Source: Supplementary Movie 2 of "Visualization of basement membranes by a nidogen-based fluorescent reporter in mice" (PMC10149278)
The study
The authors fuse human nidogen-1, a secreted protein that binds other basement membrane (BM) components, to a fluorescent protein. They make knock-in mice expressing Nid1-mCherry from the ROSA26 locus under the ubiquitous CAG promoter and test it as a probe for BMs in embryos, tissues and living retinal explants.

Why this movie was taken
It examines the BM of a blood vessel over time in a living retina isolated from a 2-week-old heterozygous R26-CAG-Nid1-mCherry mouse. One spot on the vessel wall was photobleached with a single 5 s laser irradiation, then the explant was cultured in a stage-top incubator on a confocal microscope. Single panel: a vessel with two branches. Only Nid1-mCherry is shown, in pseudo-colour according to fluorescence intensity; the colours are not different markers. Images are 10 min apart for 12 h; the printed clock (hours:minutes) runs from 00:00 to 12:00. A scale bar is drawn, but its length is not given.

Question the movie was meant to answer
What happens to the Nid1-mCherry signal at the bleached spot of the vessel wall, compared with the rest of the vessel, over the following hours?

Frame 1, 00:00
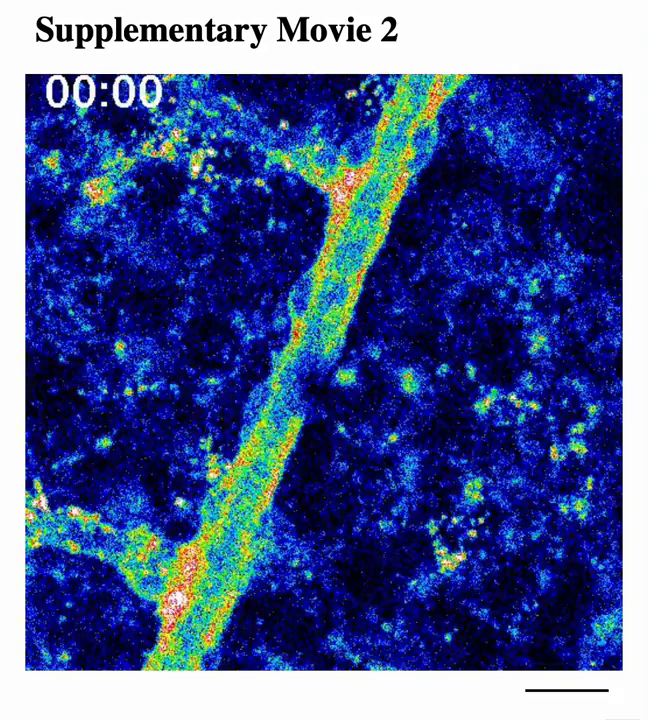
The endothelial tube of this retinal vessel is wrapped in a basement membrane, a thin sheet of laminin and collagen IV networks that pericytes normally share. Nidogen-1 is secreted and binds both networks, so Nid1-mCherry marks where the protein has been built into the sheet. The two walls appear as bright rails because the sheet is seen edge-on there, with weaker signal between them. Thin labelled outlines bulge from the wall in places, probably matrix covering pericyte bodies. Signal is strongest near the branch points, perhaps from thicker or overlapping matrix.

The bleach has just silenced mCherry in one stretch of wall between the branches: one rail stops abruptly and resumes further along, while the opposite wall remains continuous, though weaker nearby. The vessel keeps its course across the gap, so fluorescence was lost without visible breakage.

The experiment asks whether this nidogen is replaced. Sideways movement within the sheet should fill the gap from its edges; binding of soluble or newly secreted protein should fill it more evenly. A persistent gap would mean little exchange. The CAG promoter is ubiquitous, so many cell types could supply reporter. The puncta in surrounding tissue may be reporter inside cells, or autofluorescence.

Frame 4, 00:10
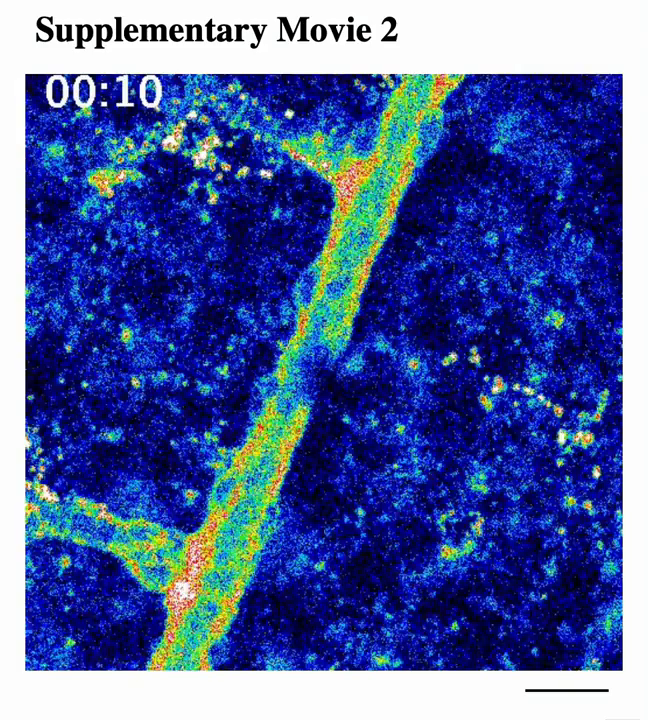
The nidogen in the vessel wall stays put over these ten minutes: the bleached rail is still missing between the branches, its two ends still stop abruptly, and the labelled wall has not visibly crept in from either side. A freely diffusing protein of this size would be expected to cross so short a gap within seconds to minutes. Most Nid1-mCherry here is therefore probably held in the sheet by its laminin and collagen IV partners, with little rapid exchange, though ten minutes cannot exclude slower replacement. The tube continues past the gap, again arguing against a break.

The puncta in the surrounding tissue do rearrange. One cluster now forms a ring around a dark centre, and others line up in a chain, which suggests granules packed around a nucleus or along a cell process, either secretory or lysosomal. Some of this probably reflects a small focus shift, since the lower branch also sharpens, so granule transport cannot be concluded. It also means slight brightness changes along the wall should not be read as new nidogen.

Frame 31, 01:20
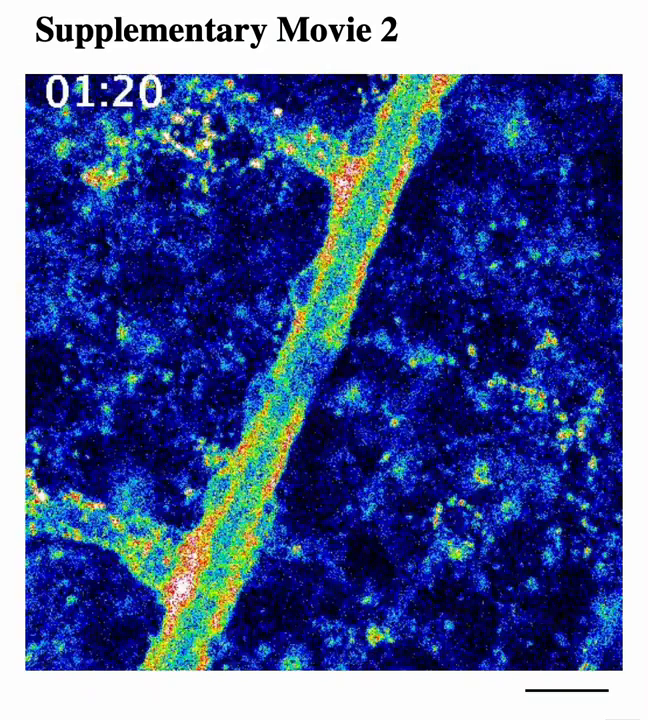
Nidogen is returning to the bleached wall. The stretch that was nearly dark at 00:10 now carries a weak, continuous signal that rejoins the vessel outline. It rose steadily: roughly a tenth of the neighbouring rails' displayed signal at 00:10, about a fifth by 00:40 and about a third by 01:20. The unbleached rails and the opposite wall kept nearly constant brightness, so a general gain in signal is not the cause. The stretch filled along its whole length while the rail ends stayed about where they were. That favours unbleached Nid1-mCherry binding from the surrounding fluid or nearby secreting cells over an advance from the edges, although lateral movement could contribute: in other basement membranes, nidogen turns over faster than laminin and collagen IV and also moves along the sheet (PMC10411871). Focus drift may exaggerate the gain.

Rounded, labelled outlines on the vessel flanks become clearer, consistent with matrix around pericyte bodies. Nearby granules keep rearranging around the same dark centre, while the chain largely holds its place. This supports vesicles moving within a living cell around its nucleus, but not their identity as secretory or lysosomal.

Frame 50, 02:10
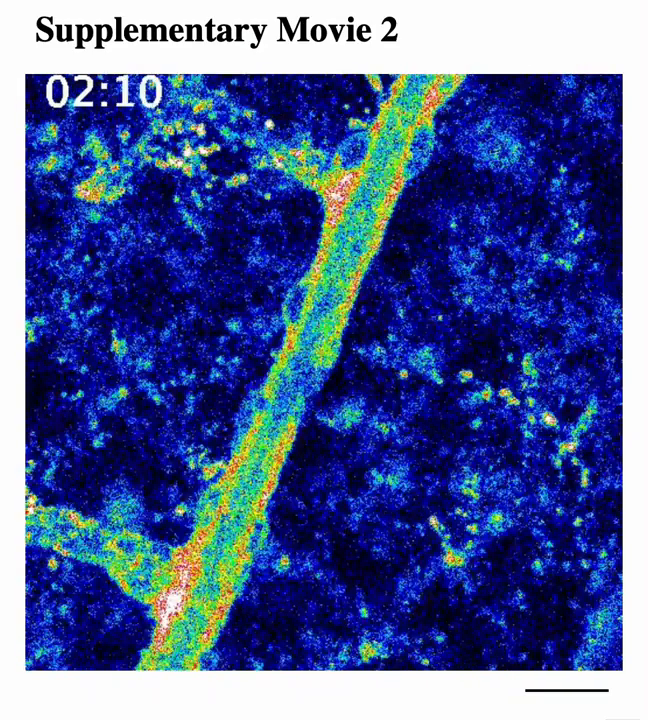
The vessel's basement membrane keeps regaining nidogen at the bleached wall, slowly. By 02:10 that stretch has risen from about a third to nearly two fifths of the neighbouring rails' displayed signal, while those rails and the opposite wall stay level. The gain over these 50 minutes is small but continues the earlier rise, so exchange has not visibly stopped. The rail ends remain abrupt and nearly as far apart, so the filling is still broad instead of an advance along the sheet from its edges. Labelled nidogen is probably occupying sites as they become free, alongside a large fraction that is still dark and bound. The rounded outline on the vessel flank near the gap persists.

The granules in the tissue are far more mobile. The ring loses its upper arc by 01:30, then becomes a compact, V-shaped group, while the chain breaks up and regroups. The loss of the ring weakens my earlier reading of its dark centre as a nucleus. A living cell probably changed shape or moved its vesicles, but the field also shifts at 02:10, and a small change of depth could add to this.

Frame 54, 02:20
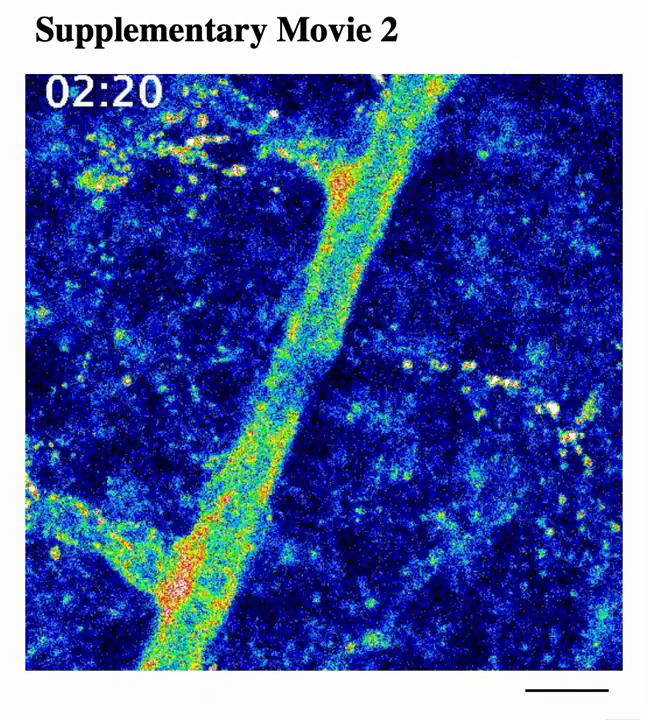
The vessel's basement membrane probably did not change in these ten minutes; the optical plane through it did. Both walls fade together, the edge-on rails blur into a more even band, and the rounded outlines on the flanks, which I took for matrix around pericytes, disappear. A stable sheet would not lose nidogen everywhere at once, so this is not turnover. The bleached stretch dims along with its neighbours and its wall is still interrupted, so the change gives no evidence of nidogen arriving or leaving there.

The V-shaped granule group has nearly vanished while the chain farther out is brighter and more continuous, as expected if they lie at different depths. Focus can therefore account for much of this rearrangement, although real movement remains possible. A faint oblique band, already hinted at, now shows better where the V was; it may be a cell process or an out-of-plane capillary.

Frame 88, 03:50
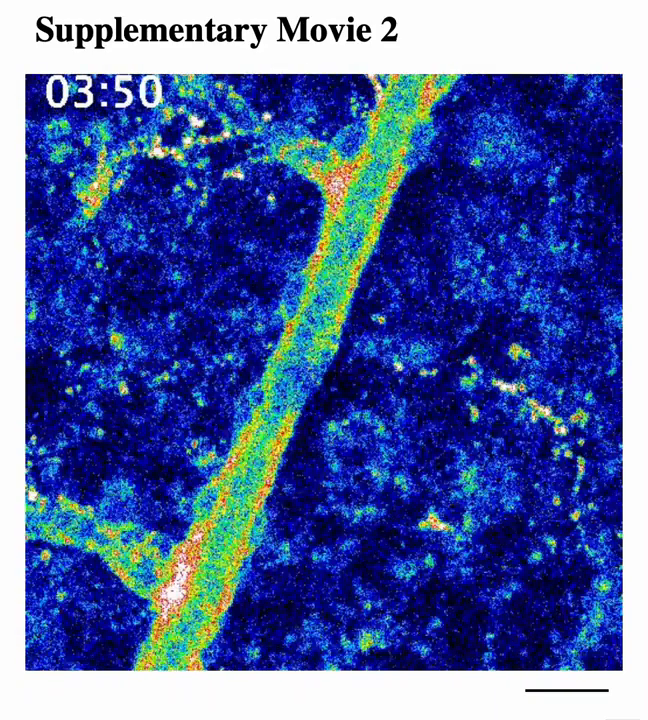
The vessel's basement membrane regains its bright edge-on rails along the whole tube, and the lower branch point brightens, so a change of focus probably explains the fading at 02:20. The bleached wall brightens with them and also gains slightly on them, from about a third to roughly two fifths of their displayed signal by 03:50. Nidogen exchange therefore probably continues at a slow pace, although a gain this small could partly come from the drifting depth. The lower rail still ends abruptly and the opposite wall runs past unbroken. Most of the bleached stretch fills together, with the upper part slightly ahead, so some labelled nidogen could also be moving in from that side.

In the tissue, a compact granule cluster emerges by 02:30 near the oblique band, brightens by 03:00, then persists while changing orientation as the band fades. The chain also extends, bending away at its far end, and a faint labelled band, probably another capillary, comes into view at the edge of the field. Gradual, differing changes in the granules suggest vesicles moving within living cells, probably combined with the slow focus shift.

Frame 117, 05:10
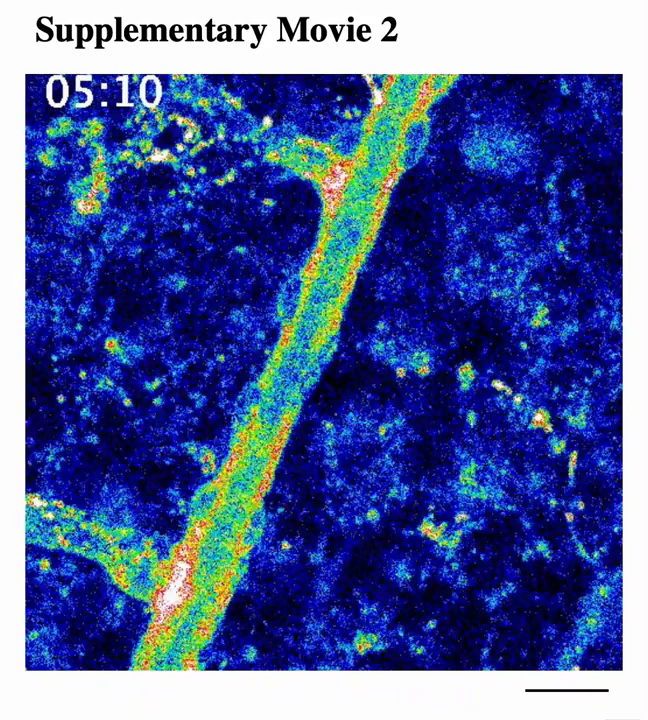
The vessel's basement membrane clearly goes on replacing nidogen more than five hours after the bleach. The bleached wall rises from roughly two fifths to nearly half of its neighbours' displayed signal and begins to show as a rail again, while the neighbours stay almost as bright and the opposite wall keeps pace with its own flanks. The gain runs through most of the stretch, and the upper end of the gap has softened more than the lower, which still ends abruptly. Supply from fluid or nearby cells remains the simplest source, with some lateral movement possible.

Thin outlines have come back on the vessel flanks, first beside the upper part of the tube by about 04:10, then more clearly near both branch points. Their return supports a focus change, not matrix loss, at 02:20. They probably are stable matrix around pericyte bodies, though no pericyte marker confirms this.

The granules keep moving beside the vessel. In the chain, they shift, merge and leave gaps while staying on one curved path, whose thin far end shows most clearly around 04:40, suggesting vesicles in a slender cell process. The compact cluster opens into a loop by 04:50, then partly regroups, and granules near the upper branch rearrange around a dark space. Living cells are probably still trafficking vesicles.

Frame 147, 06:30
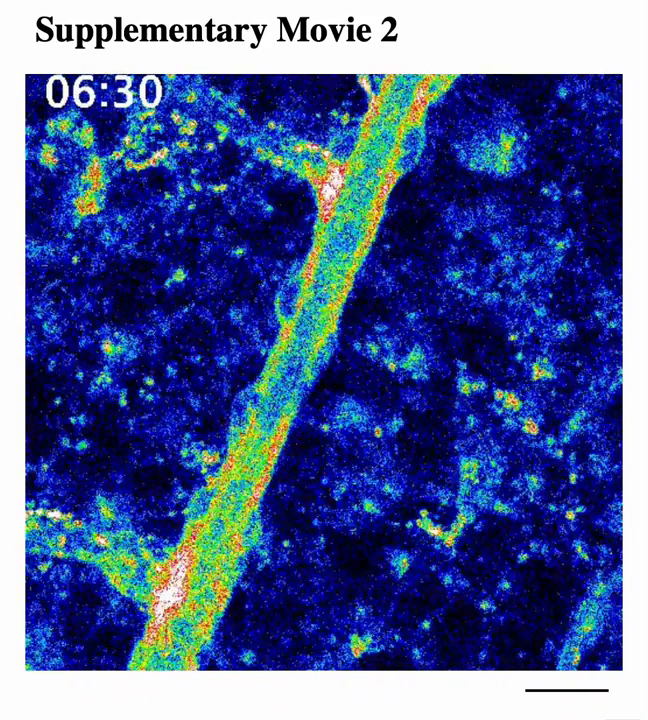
The vessel's basement membrane has recovered about half of its neighbours' displayed signal at the bleached wall by the halfway point. The gain over these 80 minutes is small, but the wall is now a continuous, weaker rail, and the gap between the abrupt lower end and the softened upper end looks shorter than in the first hours. The opposite wall runs past unbroken. Bleaching silences mCherry but should leave the nidogen in place, so dark molecules probably still occupy many laminin and collagen IV sites. Fluorescent nidogen could then bind only as sites become free, in competition with the mouse's own unlabelled nidogen, which would make recovery slow. The rounded outline on the flank above the gap sharpens by 06:10, without moving away from the wall, as expected of stable matrix around a pericyte body.

Granules nearby keep rearranging. The chain draws into a nearly continuous arc at 06:10, then breaks into clumps by 06:30 as its far end fades. The compact cluster extends an arm toward a diffuse patch, and the ring near the upper branch opens. Vesicle movement within cells or changes in cell shape probably contribute, though small depth shifts could explain some of the fading.

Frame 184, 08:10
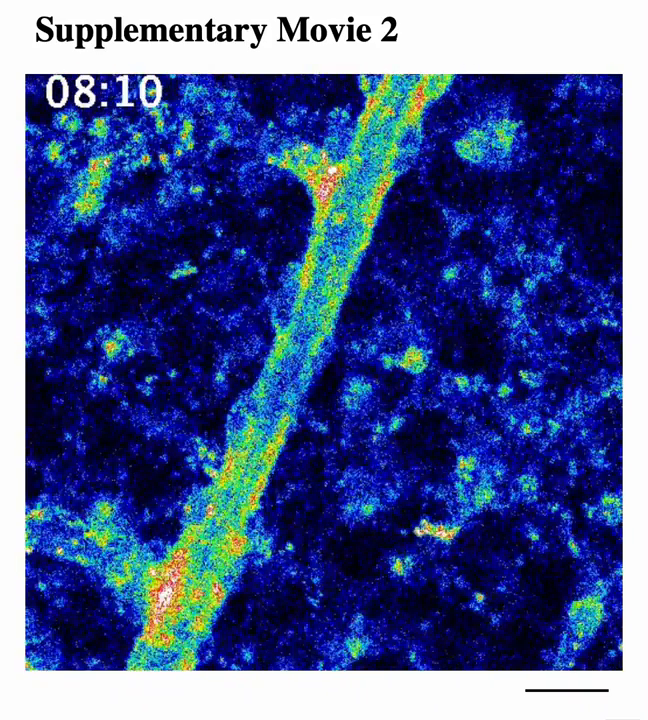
The basement membrane's recovery becomes hard to follow because the whole tube dims. Both rails fade progressively from about 07:00, losing around a fifth of their displayed signal by 08:10. The flank outline above the gap blurs, the upper branch loses its outer part and the lower branch dissolves into a granular patch. The bleached wall fades less and stays at roughly half to three fifths of its neighbours. Its reduced contrast is therefore not clear evidence of recovery, and nothing shows that the regained nidogen is lost. A slow change of depth is the likeliest cause, because the capillary at the edge of the field grows clearer meanwhile; gradual imaging bleaching may add to it. The opposite wall also weakens beside the gap, perhaps because this level of the tube was bleached more broadly.

The tissue granules follow separate courses. The compact V-shaped cluster pulls in its arm by about 07:20 and becomes a short, bright rod, which persists. The chain loses clumps step by step and is faint by 08:10, while the group nearer the vessel becomes more compact and brighter. Vesicles in the rod are probably gathering within a living cell, although depth may explain the fading of the chain.

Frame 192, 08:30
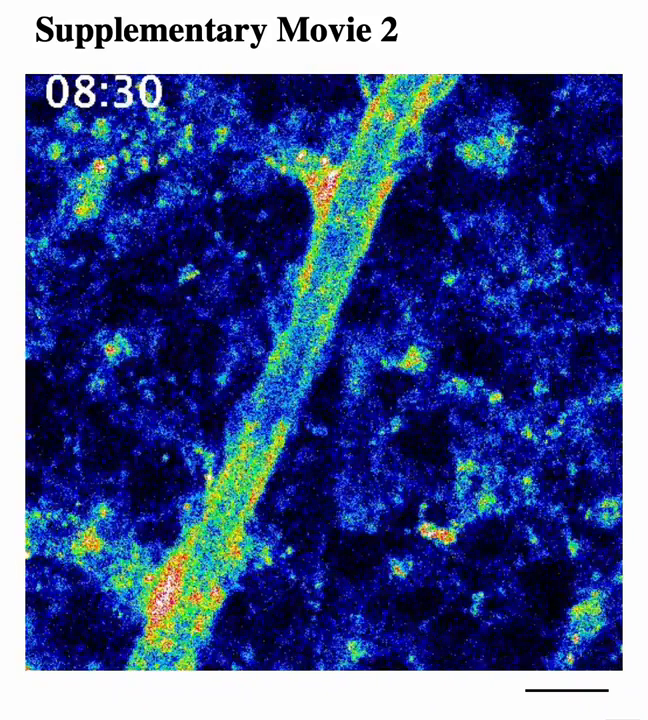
The vessel's basement membrane shows no clear new nidogen exchange over these 20 minutes. The bleached wall keeps about the same signal, and the rail below it still ends abruptly at the same place along the tube. The opposite wall has also become weak beside it, so a dim belt now spans the tube between the branches. The laser pulse probably silenced nidogen in much of the vessel's circumference at this depth, which an optical section drifting through the tube would reveal; new matrix loss on the opposite wall is less likely, because that wall beyond the belt has hardly changed. The neighbouring walls have not regained their earlier brightness, and the flank outline above the gap remains blurred, as expected if the plane is still displaced.

The granule rod beside the vessel is still being remodelled. It shortens by 08:20 as a faint thread rises from its end nearer the vessel, and by 08:30 it tilts and that thread becomes a small hook. The triangular granule group closer to the vessel barely changes, so a shift of the whole tissue cannot explain this. Vesicles are probably moving within one cell, or that cell is changing shape, though a small local tilt in depth could look similar.

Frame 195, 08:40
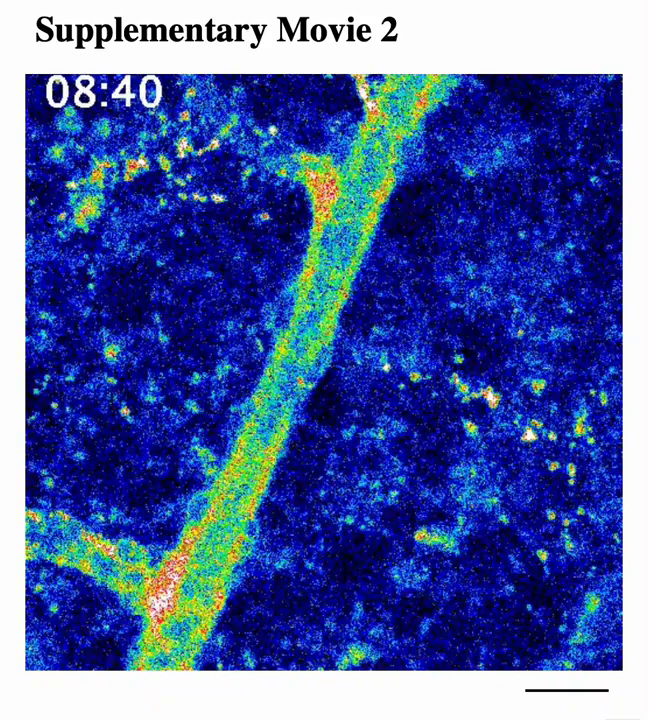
The vessel's basement membrane probably did not remodel in these ten minutes. Instead, the optical section jumped to another depth in the explant. The lower branch, a diffuse, granular patch at 08:30, now shows as a tube with two labelled walls joining the main vessel. The flank outline opposite the upper branch disappears, and much of the tissue granule pattern is replaced by different, sharper puncta. No cell or matrix would be expected to rebuild all of this at once.

The bleached wall now looks more continuous with its neighbours, at roughly two thirds of their displayed signal, and the abrupt upper end of the lower rail has softened. After hours of slow, steady gain, a sudden burst of nidogen binding is unlikely. The opposite wall brightens at the same moment and the dim belt across the tube fades, so the section probably cuts a level that the laser bleached less completely. The step should not be added to the recovery measured earlier. A bright punctum also appears on the bleached wall itself, and may be a vesicle in an endothelial cell or pericyte, or a local clump of reporter in the matrix, brought into view by the jump. The granule rod has faded to a short remnant, but this cannot be read as vesicle transport.

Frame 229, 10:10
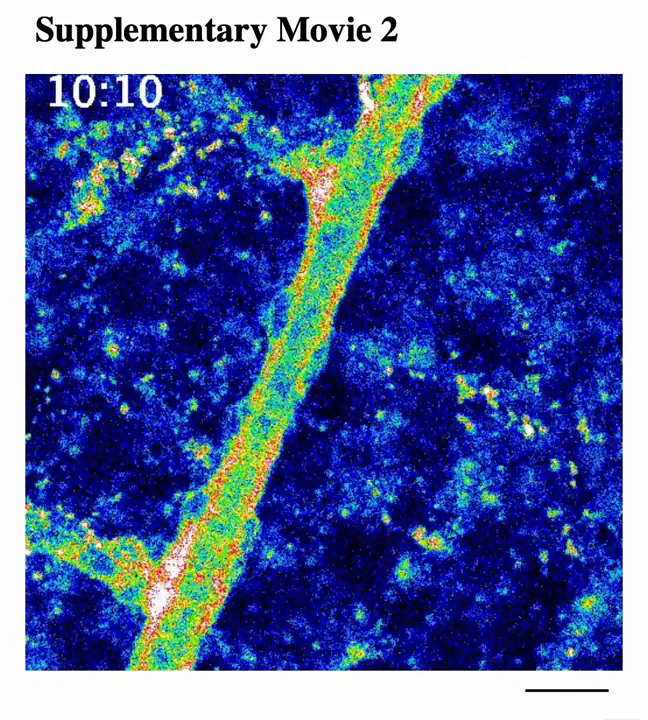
The vessel's basement membrane carries substantial nidogen along the once-bleached wall ten hours after the laser pulse. At this depth that stretch holds at roughly two thirds to seven tenths of its neighbours' displayed signal. Both rails sharpen and brighten gradually along the whole tube, and the bleached wall brightens with them without falling behind. Flank outlines return beside the upper branch by 08:50 and more clearly above the gap by 09:40, while the lower branch becomes more granular. A slow drift in depth explains the shared brightening better than new nidogen, so this interval shows that the recovered signal persists but does not allow a rate. The bright punctum on the bleached wall stays in nearly the same place throughout, raising the signal only locally; it could be matrix-bound reporter or a stationary vesicle in a vessel cell.

Most tissue granules hold their positions, while the brightest clump in the chain draws into a bar by 09:10, arches, then divides by 09:50. The rod brightens and tilts by 10:10, so its fading at 08:40 was probably a depth effect. Such local reshaping suggests continued vesicle movement in living cells.

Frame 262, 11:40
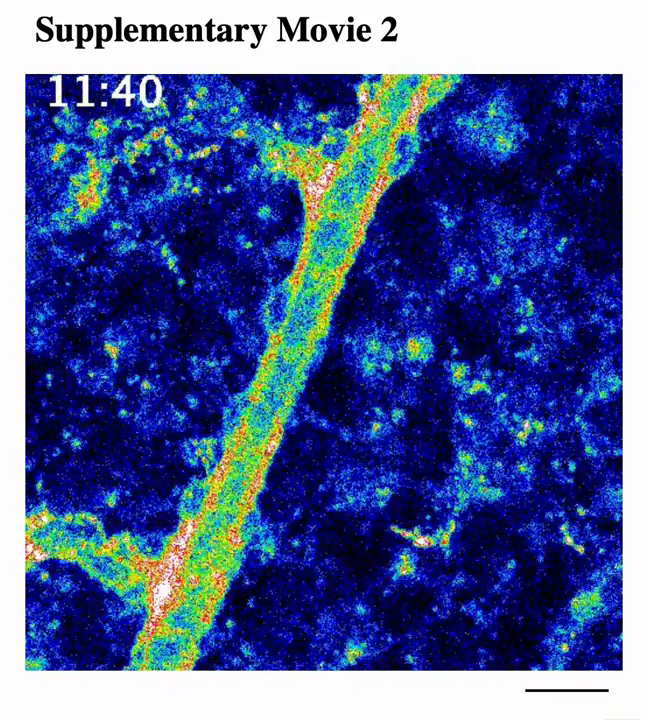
The vessel's basement membrane shows no further measurable gain of nidogen at the bleached wall between 10:10 and 11:40. That stretch stays at about two thirds of its neighbours' displayed signal and forms a continuous, slightly weaker rail, while the opposite wall keeps its signal. Recovery may be nearing a plateau below full, with a remaining fraction bound for longer than half a day. Dark nidogen still occupying sites, or little new secretion in the explant, would look the same. The bright punctum on this wall remains until about 11:10 and is no longer distinct by 11:30, through movement, dispersal or a change of depth.

The flank outlines opposite the upper branch and above the gap sharpen into loops against the wall, and the lower branch regains two walls around a weaker centre, most likely through slow depth drift.

The granule rod lengthens by 11:10, then spreads into a shallow hook by 11:40, while the chain farther out dims and scatters. Vesicles are probably spreading along a cell process, though drift may explain the chain's fading.

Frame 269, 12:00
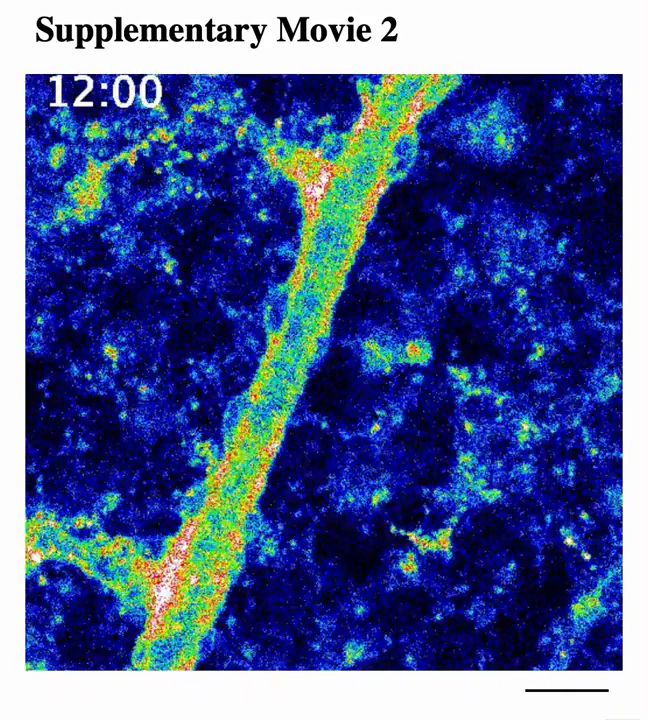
The vessel's basement membrane ends the 12 hours with most, but not all, of the nidogen signal restored at the bleached spot. The once-dark wall is a continuous rail between the branches, at roughly seven tenths of its neighbours' displayed signal, and only a modest step marks where the lower rail begins. The opposite wall runs past brighter. Slow replacement of dark nidogen by fluorescent molecules would explain this, with a fraction held longer by laminin and collagen IV or limited by secretion in the explant. The depth shifts make the final value approximate. The lower branch turns more granular again while the flank outlines persist, as expected of slight depth drift.

Beside the vessel, two granule patches become joined by a brighter bridge by 12:00, and the hook keeps its overall shape. Near the upper branch, granules line up into a beaded row leading to a bright clump. Vesicles are probably still moving within cells, though drift may contribute.

